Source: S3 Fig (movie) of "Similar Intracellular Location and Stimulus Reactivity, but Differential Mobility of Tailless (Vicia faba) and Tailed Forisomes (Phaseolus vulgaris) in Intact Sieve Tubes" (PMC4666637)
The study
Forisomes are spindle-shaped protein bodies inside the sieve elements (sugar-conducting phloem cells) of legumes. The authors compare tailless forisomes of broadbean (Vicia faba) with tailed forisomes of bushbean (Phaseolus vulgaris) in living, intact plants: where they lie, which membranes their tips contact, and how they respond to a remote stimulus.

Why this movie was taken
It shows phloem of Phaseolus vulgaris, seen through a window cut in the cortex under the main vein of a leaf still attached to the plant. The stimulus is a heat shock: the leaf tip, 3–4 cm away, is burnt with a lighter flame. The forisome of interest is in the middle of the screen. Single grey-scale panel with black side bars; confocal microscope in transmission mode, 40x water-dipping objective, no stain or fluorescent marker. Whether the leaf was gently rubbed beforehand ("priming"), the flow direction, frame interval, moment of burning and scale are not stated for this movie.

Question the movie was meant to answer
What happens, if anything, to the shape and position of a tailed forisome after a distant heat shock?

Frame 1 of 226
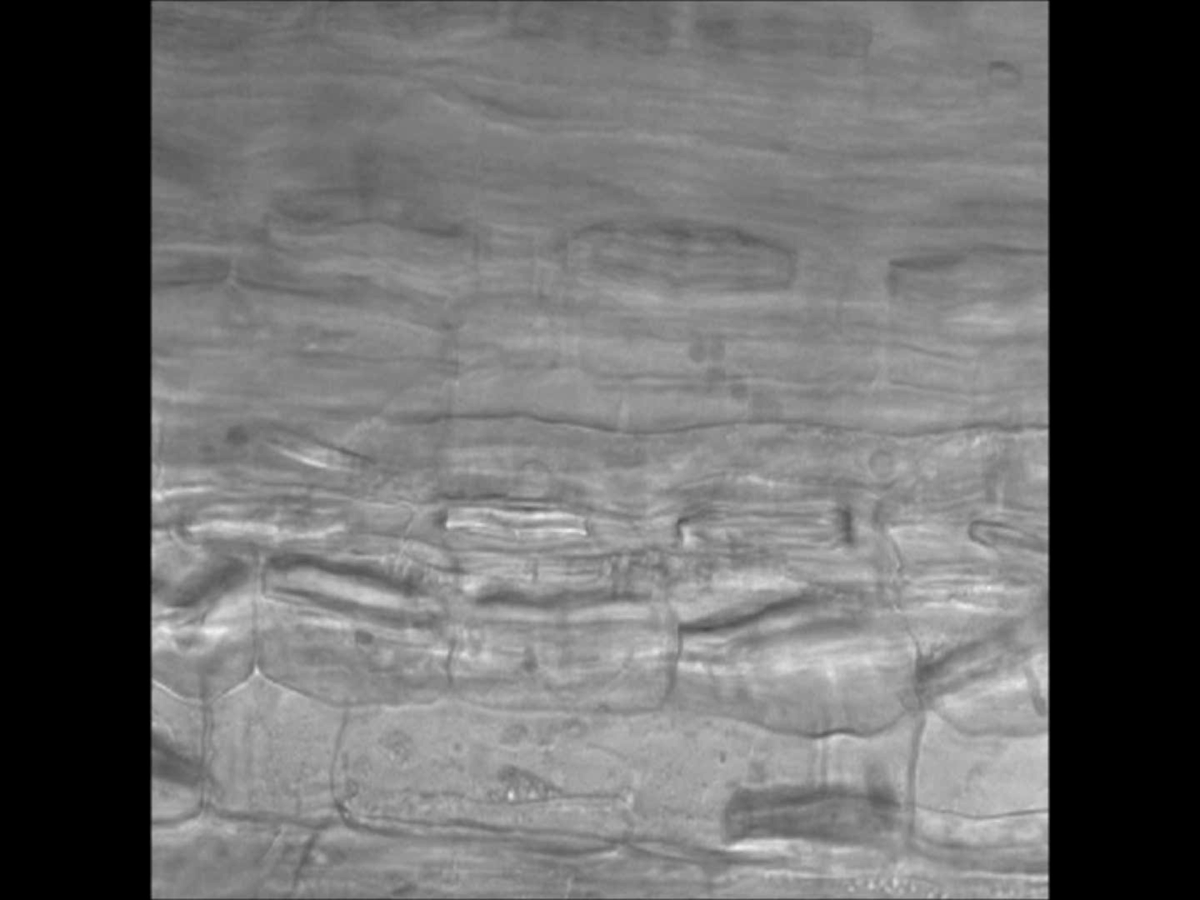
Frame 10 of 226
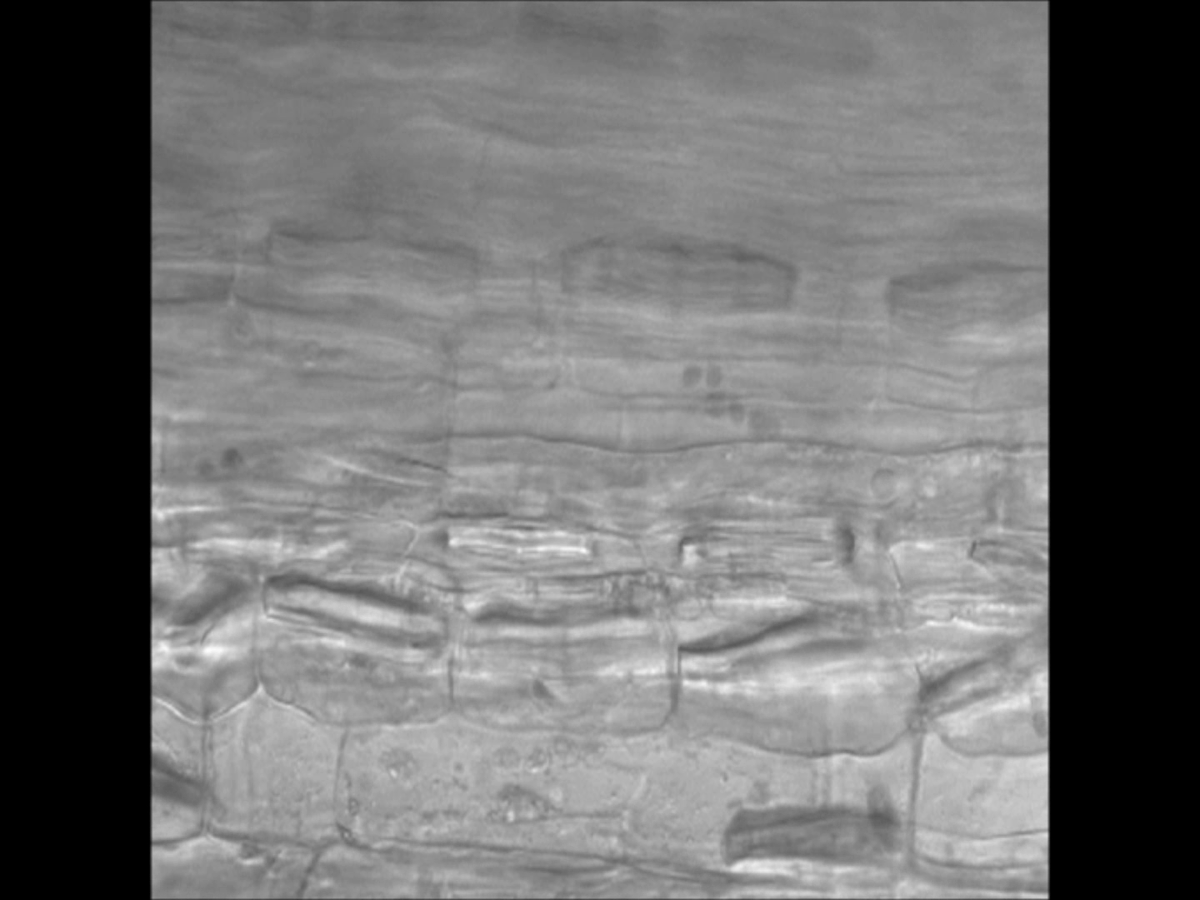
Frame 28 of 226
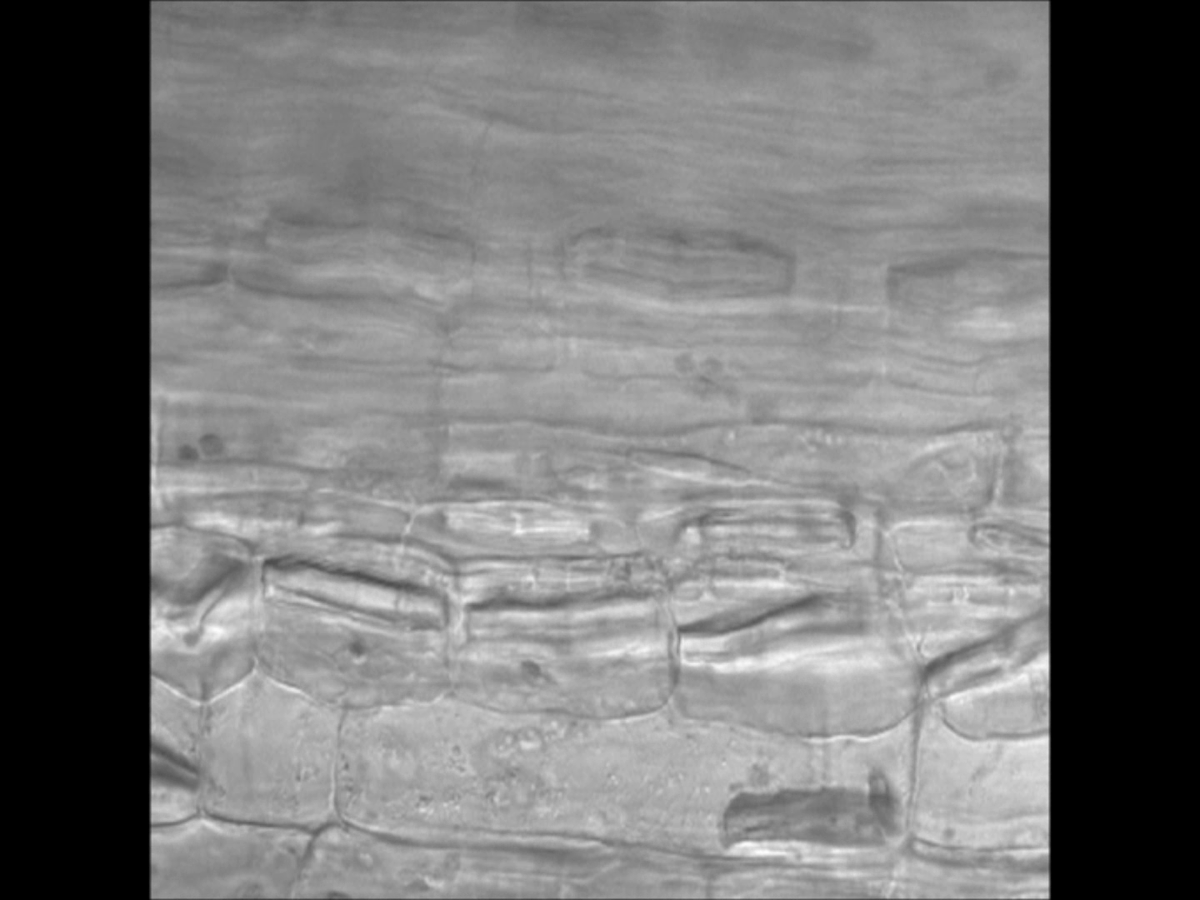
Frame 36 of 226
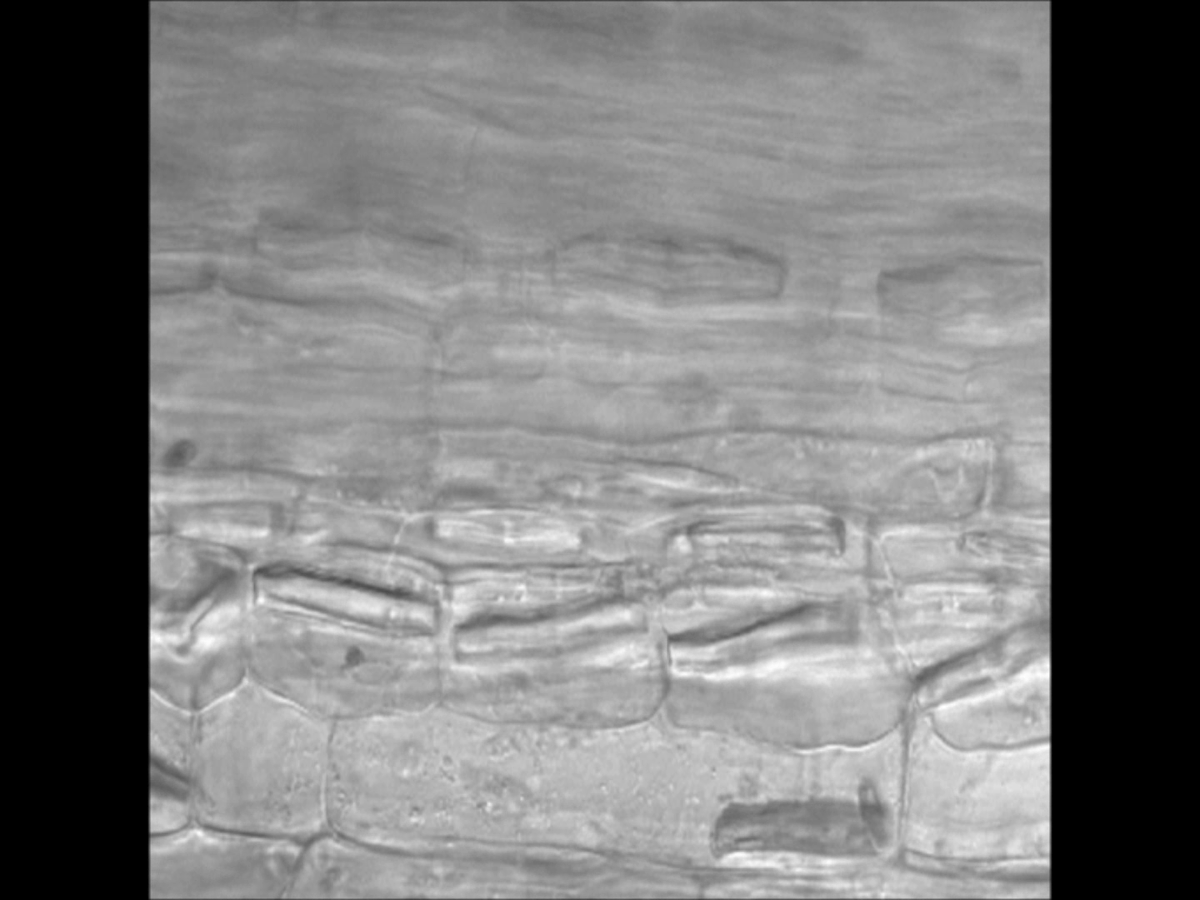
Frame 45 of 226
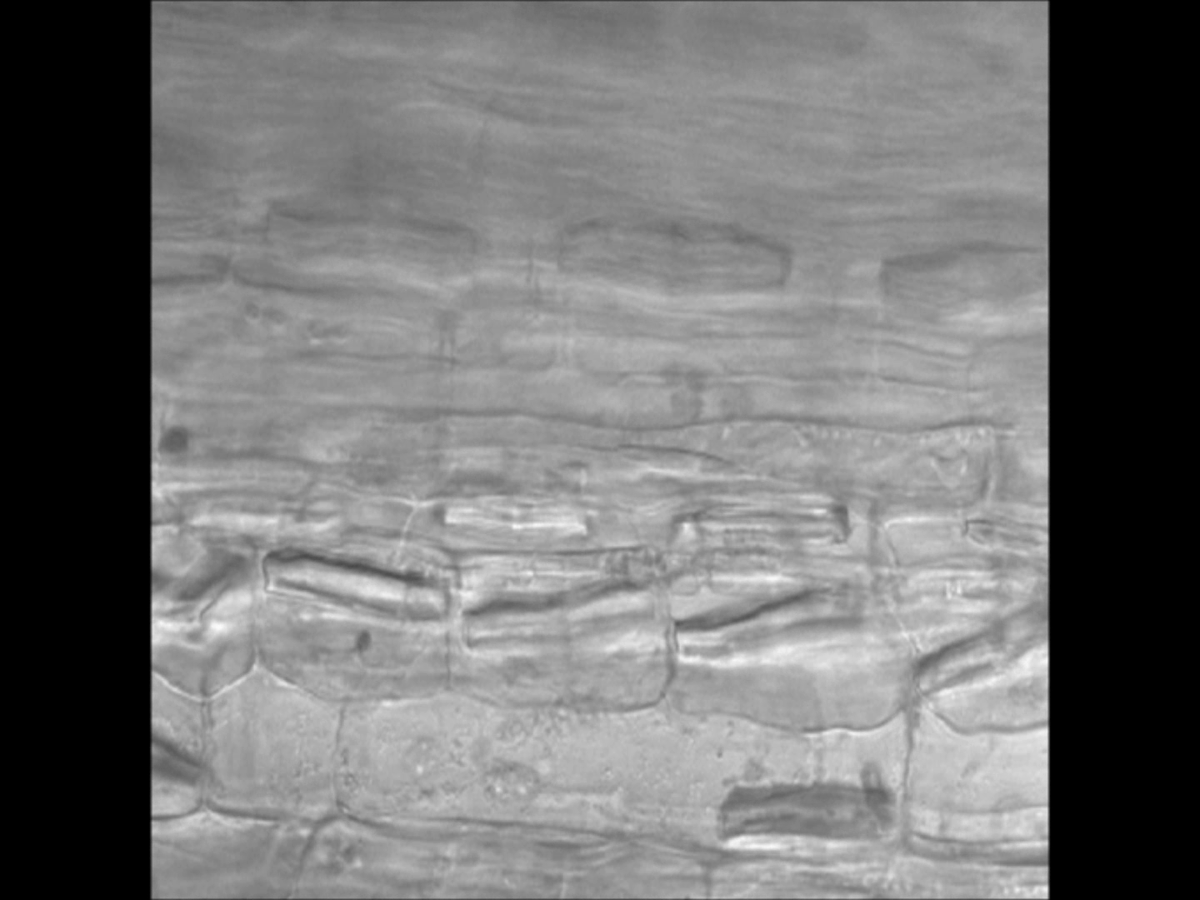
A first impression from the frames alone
A condensed forisome candidate is carried along its sieve tube in two separate bouts and then parks short of the cross wall. Seen: a tapered refracting body lies further along the vein in the new images up to frame 28. It then rests, advances again at about frames 80 and 88, and stays put to the end, while walls and crystals hardly shift along the vein. It never becomes a short, thick plug. Known: calcium-dispersed forisomes shorten, swell and lose contrast. Inference: a remote stimulus or handling may move a forisome by flow or pressure without switching it, and in two pulses. Two bouts could mean two pressure transients, or a temporary catch on membrane that later let go. The burn is unmarked, so cause is open.

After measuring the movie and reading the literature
Bean protein spindle moves, stops, moves again
After a distant leaf burn, one spindle-shaped protein body in a bean sugar-conducting cell travels more than half the cell's length against the stated sap flow without rounding up, with one stop on the way; the paper already reports and pictures the journey, though not the stop.

Cause, motor and dependence on the burn cannot be tested in this movie; what follows concerns one forisome and one stop.

Forisomes are protein spindles that usually answer a distant wound by swelling and blocking their sieve element. Here a bean forisome travels instead. The movie is a slideshow of 26 distinct stills, each held about 8-9 frames, so frame counts are not time. After aligning stills to a crystal beside the file, fixed crystals stay within about 4 px along the vein, while the leading tip goes from 375 to about 450, 595 and 750 px by frames 1, 10, 19 and 28, holds 742-750 in six of six stills, passes about 800 at frame 80 and stays at its final place from frame 88.

Is it refocusing on several static bodies? Unlikely. Between frames 10 and 19 it moves 147 px while the neighbouring crystals look almost unchanged (0.96), and between 54 and 62 the focus changes with no travel. The stop and final places are occupied in turn, not together. Results against me: one large step coincides with refocus, the earliest positions and frame 80 match no better than unrelated tissue and rest on sight, the automatic length trace failed in five stills, and at frames 62-71 the body looks blurred with a bright patch. It never looks rounded like the calcium-treated forisome of S4, but a slight transient change during the stop is not excluded. My earlier remark on plastids moving the opposite way did not survive tracking and is withdrawn.

The main part is in the source paper. Fig 5G-I shows this cell at 0, 0.3 and 0.5 min, and 37 of 95 basal forisomes moved without dispersing. By the figure's scale bar I estimate about 63 um before the stop and 18 um after, ending about 20 um short of the upstream plate. Stated flow is right to left, so 'carried along' by ordinary flow is wrong; temporary back-flow toward the burnt tip remains possible. The authors prefer an actin-linked mechanism because latrunculin A abolished movement (0 of 74) and broadbean forisomes stay put.

What the paper leaves out is the stop, seen once and bounded only by the roughly 12 s between panels H and I. Catch and release is my preferred guess; two pulses have no independent support. Eight searches found no other report of forisome travel. Overall: a correct observation, mostly the paper's headline result, with a small undocumented detail.

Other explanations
(1) Refocusing between static bodies: against, 147 px of movement at almost unchanged focus, and exclusive occupancy of stop and final site; for, one step (f19-f28) does coincide with refocus. About 3%. (2) Drift or shear: against, crystals within about 4 px versus about 490 px. Under 2%. (3) Passive back-flow toward the burnt tip: for, direction is toward the upstream end and no motor is needed; against, the paper's Vicia and latrunculin controls, though latrunculin-treated forisomes dispersed instead, so loss of movement could be a change of response. About 35% as driver, untested here. (4) Actin-linked movement, the authors' view: about 40%, their drug data only. (5) Uneven sampling makes the stop look long: if the Fig 5 matches hold and t0 is the first still, three intervals took about 18 s and the next six about 12 s, so spacing is uneven or t0 is another moment. The stop cannot be timed beyond lying inside the 0.2 min (about 6-18 s with rounding) between H and I. (6) A transient partial shape change at f62-f71 released the body: the look changes there but with refocus (NCC 0.66); about 10%. (7) Movement unrelated to the burn: not excluded in this movie.

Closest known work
PMC4666637 (source, opened in full): same forisome, same travel without dispersion, same direction. Left as new: only the mid-cell stop and the final place beyond panel I, in 1 forisome. PMC7825422 (opened at keyword passages): remote heat in four other legumes; the passages returned concern dispersion, not travel. PMC3871815 (opened at keyword passages): remote burn and aphids; suggests a turgor drop before dispersal, relevant to the pressure rival; no travel in the passages returned. PMC10181200, PMC8867008: search openings only. Eight searches.

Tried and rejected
Speeds per frame: rejected, held stills without time stamps and Fig 5 times that do not fit equal spacing. f1 template: locks onto static texture near x 375 in most stills. Opposite motion of plastids in a neighbouring cell, stated in my first version: withdrawn, the tracking test did not hold an identity (scores about 0.5-0.75, jumping positions). Automatic spindle length: unreliable in five stills. Minimum-intensity kymograph: too cluttered. Whole-field registration: layers differ by up to about 17 px, so the nearby crystal was used.

